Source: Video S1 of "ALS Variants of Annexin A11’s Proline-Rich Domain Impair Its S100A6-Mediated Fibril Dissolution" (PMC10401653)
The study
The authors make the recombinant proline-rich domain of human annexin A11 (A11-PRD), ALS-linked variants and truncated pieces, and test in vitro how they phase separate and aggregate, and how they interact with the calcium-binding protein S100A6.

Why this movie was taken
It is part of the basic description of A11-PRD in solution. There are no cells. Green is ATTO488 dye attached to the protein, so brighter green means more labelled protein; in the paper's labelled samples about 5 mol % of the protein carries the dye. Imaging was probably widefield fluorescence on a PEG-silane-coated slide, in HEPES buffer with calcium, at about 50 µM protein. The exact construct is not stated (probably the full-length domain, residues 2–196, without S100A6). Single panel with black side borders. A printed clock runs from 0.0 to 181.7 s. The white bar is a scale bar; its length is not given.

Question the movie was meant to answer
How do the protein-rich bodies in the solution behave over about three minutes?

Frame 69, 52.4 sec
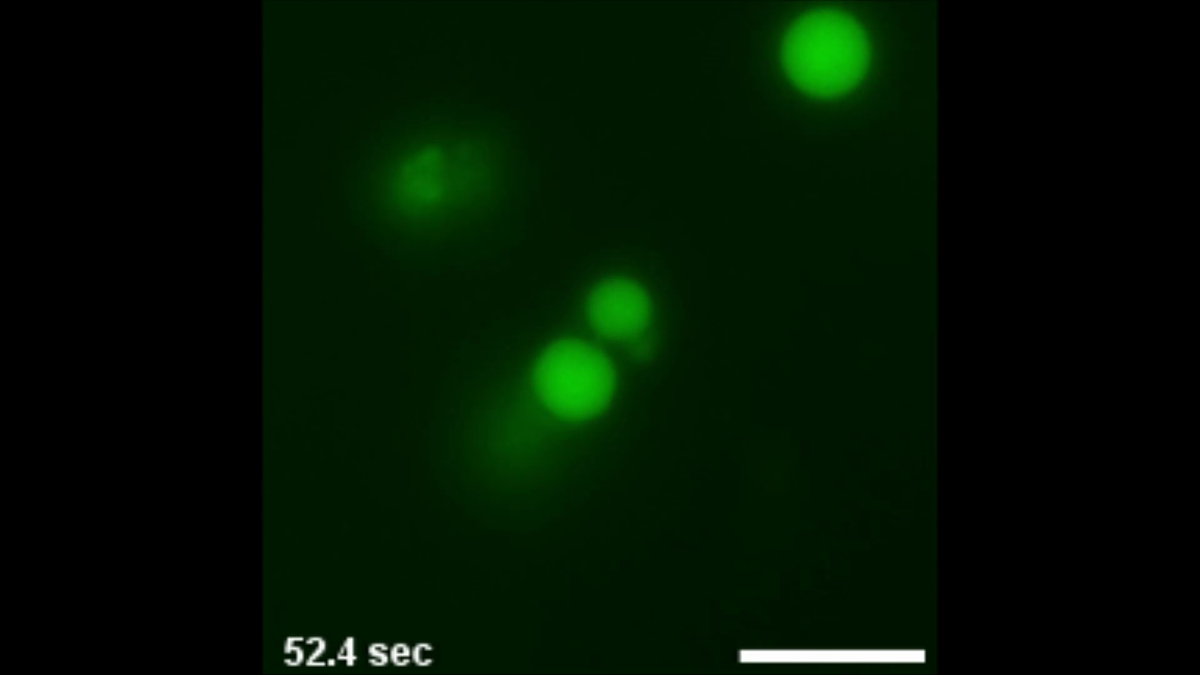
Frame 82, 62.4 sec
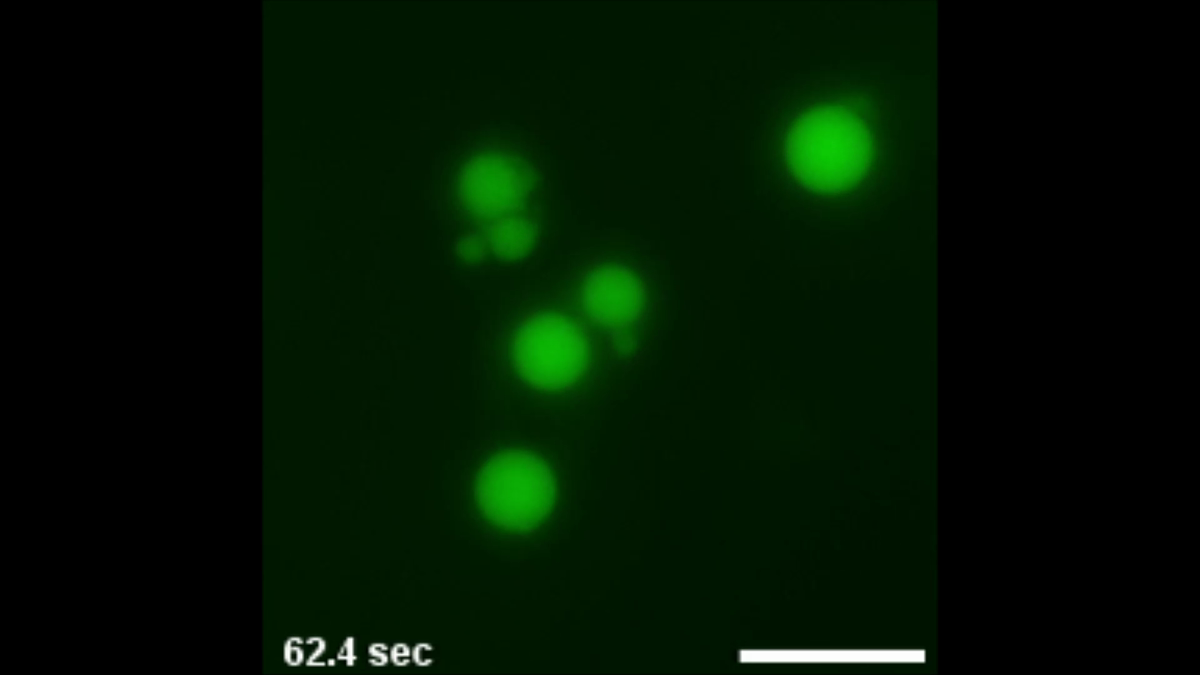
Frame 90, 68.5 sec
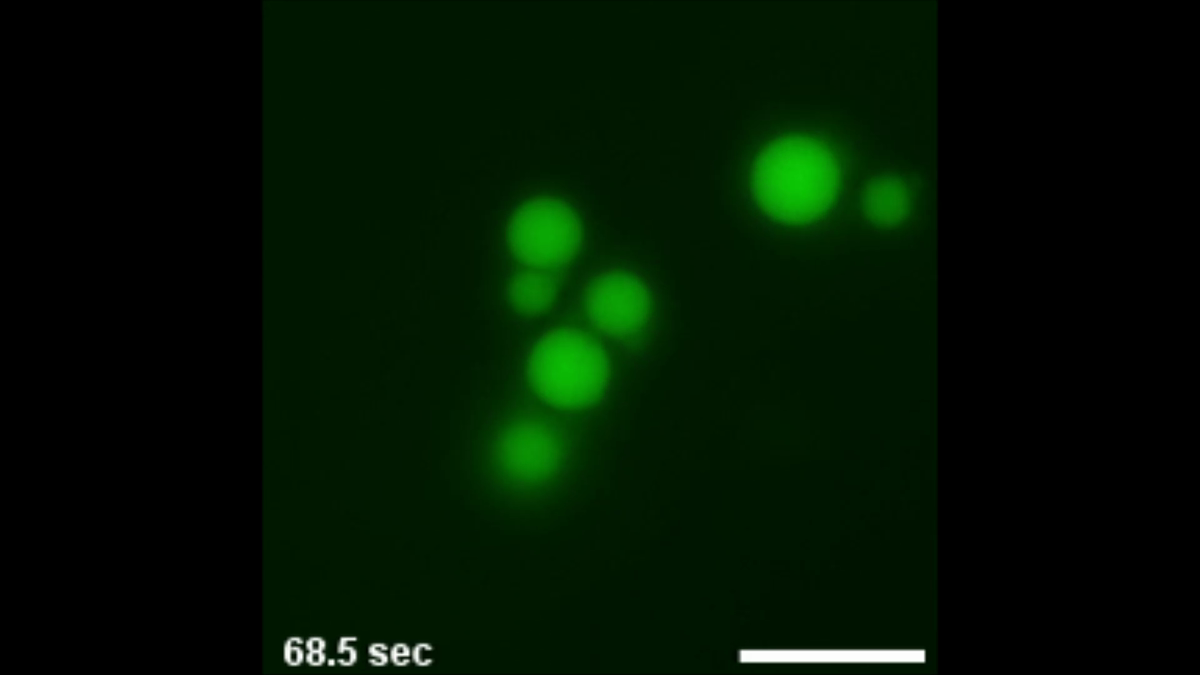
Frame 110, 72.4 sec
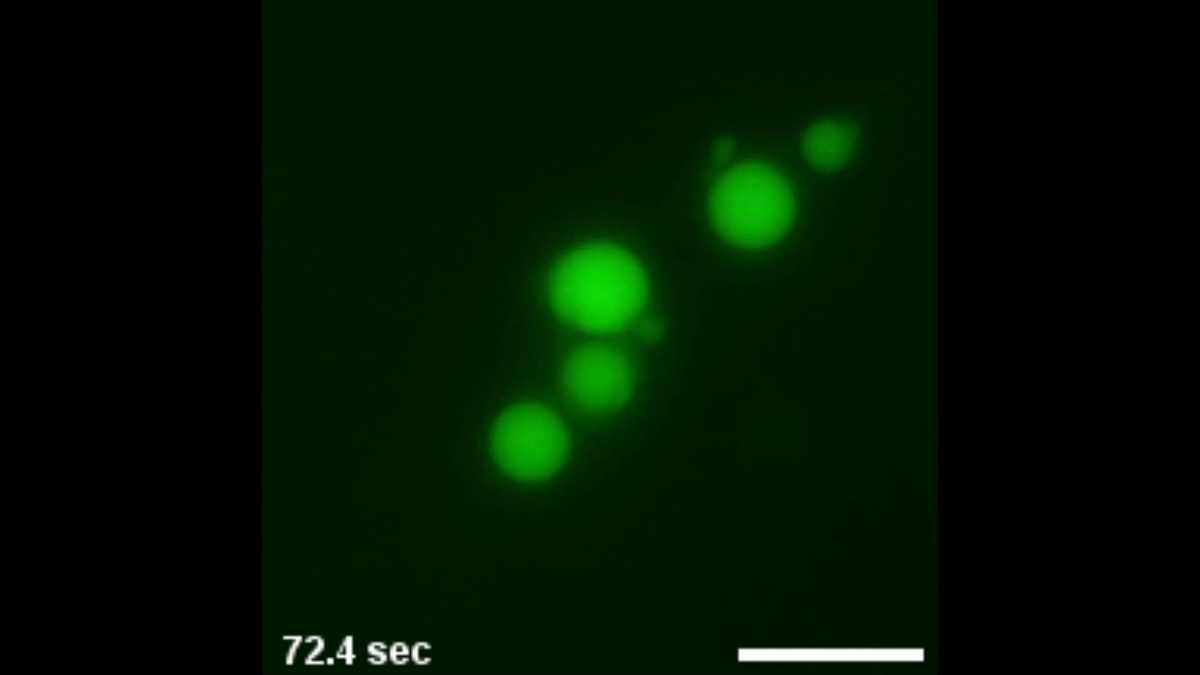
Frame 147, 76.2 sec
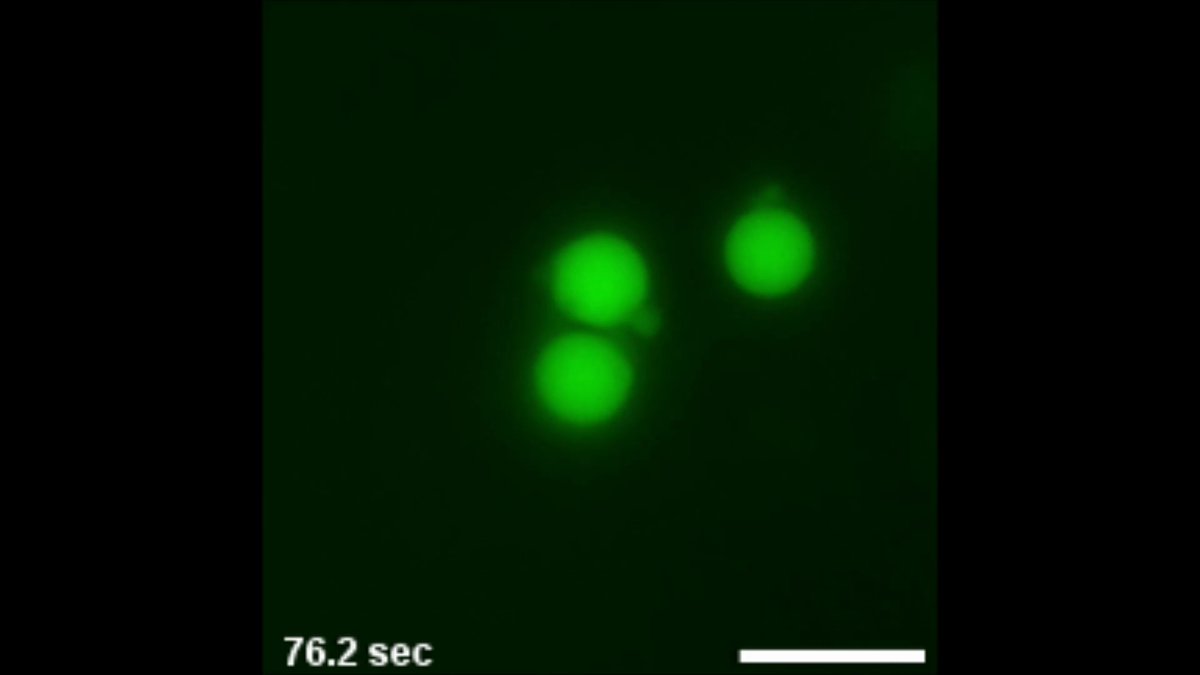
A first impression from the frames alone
A second, poorly wetting form of protein-rich material decorates fluid droplets, sometimes as beaded strings. A dim body stays on the pair's smaller droplet from about 42 s, survives that droplet's fusion at 71.6 s, and remains on the product until about 120 s. Similar bodies sit on at least four other droplets; some look two-lobed or string-like (distant droplet at 112.4 s, underside of the newcomer at 119.3 s, a third droplet at 120-121 s). Free tiny droplets were absorbed within about a second of visible contact at about 140 and 148 s, so size alone does not explain persistence. Partial wetting by a gel or solid aggregate would place such bodies at the surface. If these are early aggregates, the droplet surface may collect or seed them; A11-PRD condensates are reported elsewhere to become amyloid (PMC10634317). The movie does not identify the material, which could also be debris or dye-protein clumps.

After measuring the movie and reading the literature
Tiny clumps stick to fluid droplets without merging
Small protein-rich bodies, about half a micrometre across and often two-lobed, cling to the surface of fluid annexin A11 droplets, one of them for over a minute without merging, but the movie cannot say whether they are gel, early aggregates or very small droplets whose merging has stalled.

The tests that would name this material (bleaching an attached body, an amyloid dye, spun protein) cannot be run on this movie, so its physical state stays open.

The bodies themselves are real. On the upper central droplet one body, about 0.3 um in radius, is visible from about 40 to 118 s, through its host's fusion at about 70 s. This is the only body with a full time course; four other hosts carry similar bodies by eye. The body turns with its host: over 93 exposures its angle to the neighbouring droplet varies by only 2.5-2.8 degrees SD while the assembly wanders far more. Similar bodies drift free at 18-44 s, and two lobes fit much better than one in 11 of 29 such detections, against 0 of 8 for a free round droplet. These detections come from a few bodies seen repeatedly.

The reader's contrast holds: two of two free droplets of about 0.5 um radius were absorbed within about one exposure, each confirmed by growth of the host. They have about four times the volume of the main body, so size is not fully controlled.

Two measurements go against a second form of material. The attached body is about as bright as ordinary dense phase of its size. And full-size fluid droplets also refuse to merge: the central pair stayed 83.1 px apart (SD 1.0) for all 61 exposures from 23 to 70 s, in apparent contact, before each fused with another droplet. Two measurements go for it. The lobes stay unrounded, when micron-size droplets round up within about 1.5 s. And free bodies are dimmer for their size than fluid droplets, median 0.57 against about 1, although defocus and lobed shape contribute.

I put gel-like or aggregated clusters at 0.47, stalled tiny droplets at 0.40 and debris at 0.12. Surface seeding is not needed for the two-lobed bodies, because they already exist in solution; adsorption is enough.

The source paper presents the movie only as droplet fusion, and none of its figures shows attached bodies. The nearest opened precedent is full-length annexin A11 with the D40G mutation, which forms large droplets and smaller, non-fusing gelled bodies (PMC6890474). What is left as new is a wild-type, isolated-domain example in which such bodies cling to fluid droplets. The cited PMC10634317 concerns annexin A7. With one movie and one construct this is a modest, untested lead.

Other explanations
1. Very small droplets of the same fluid with stalled coalescence (about 0.40). FOR: attached brightness fits the same density. The upper-lower central pair stayed at 83.1 px, SD 1.0 (summed radii about 84), for all 61 exposures from 23 to 70 s without merging, though each then fused with another droplet at 70-74 s. Droplets of radius about 22 and 24 px sat together (frames 82-88) before becoming one of about 30 px. AGAINST: free bodies keep two lobes and are dimmer for their size; 2 of 2 somewhat larger droplets merged at once.

2. Debris, dye-protein clumps or slide residue (about 0.12). FOR: no chemistry in the movie; free bodies dim for size. AGAINST: they drift freely, carry label and are not fixed to the slide.

3. Optical or codec artefact, or a droplet lying behind (about 0.01 for the main body). AGAINST: fixed angle to its host through 93 exposures. Saturation affects only the largest droplet.

4. Surface-nucleated early amyloid, a sub-case of the best explanation (under 0.1). Bulk ThT half-time is about 1.6 h at 37 C; the sample's age is not given.

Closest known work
PMC6890474 (opened), the closest: full-length annexin A11 with ALS mutation D40G forms 'both large spherical droplets and smaller, non-fusing gelled condensates'; wild type forms fusing droplets. Same: small non-fusing bodies beside fluid droplets of this protein. Left as new: the wild-type isolated domain, two-lobed free bodies, and attachment to and turning with fluid droplets (not described in the passages read).
PMC10634317 (opened): this is annexin A7, not A11; it cites the present source for A11 amyloid. A7 condensates rarely fuse and recover about 10%.
PMC10533390 (opened): hnRNPA1 fibrils start at the droplet interface as a ThT-positive rim, not attached particles.
PMC11288893 (opened): aged FUS droplets grow a beta-sheet crust over days to months.
PMC8924231 (opened): simulations where hardening outpaces fusion and leaves aspherical clusters.
PMC11788481 (abstract only): simulated stalled coalescence.
PMC8758715 (listing only): protein nanoclusters stabilising condensate surfaces.

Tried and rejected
My first reading that brightness shows no difference from the dense phase: narrowed. It holds for the attached body, but free bodies have a median ratio of 0.57 against about 1 in controls.
Two-lobed look as motion or focus blur: tested with a free round droplet; 0 of 8 control detections reach a two-fold fit gain (maximum 1.78), against 11 of 29.
Body wedged between two droplets: rejected by geometry; a body touching both would sit at about 38-46 deg, measured 60-68 deg (inference).
The 140 s absorption: first suspected a miss because the tracked droplet leaves focus, but a second droplet enlarges the left small droplet.
First automatic tracking of the attached body locked onto the neighbour; replaced by a multi-peak angular fit.
Deeper seating of the body after the fusion (aligned averages): not claimed, since tilt out of the image plane would look the same.
Bodies per droplet area: not attempted, focus and projection hide too many.

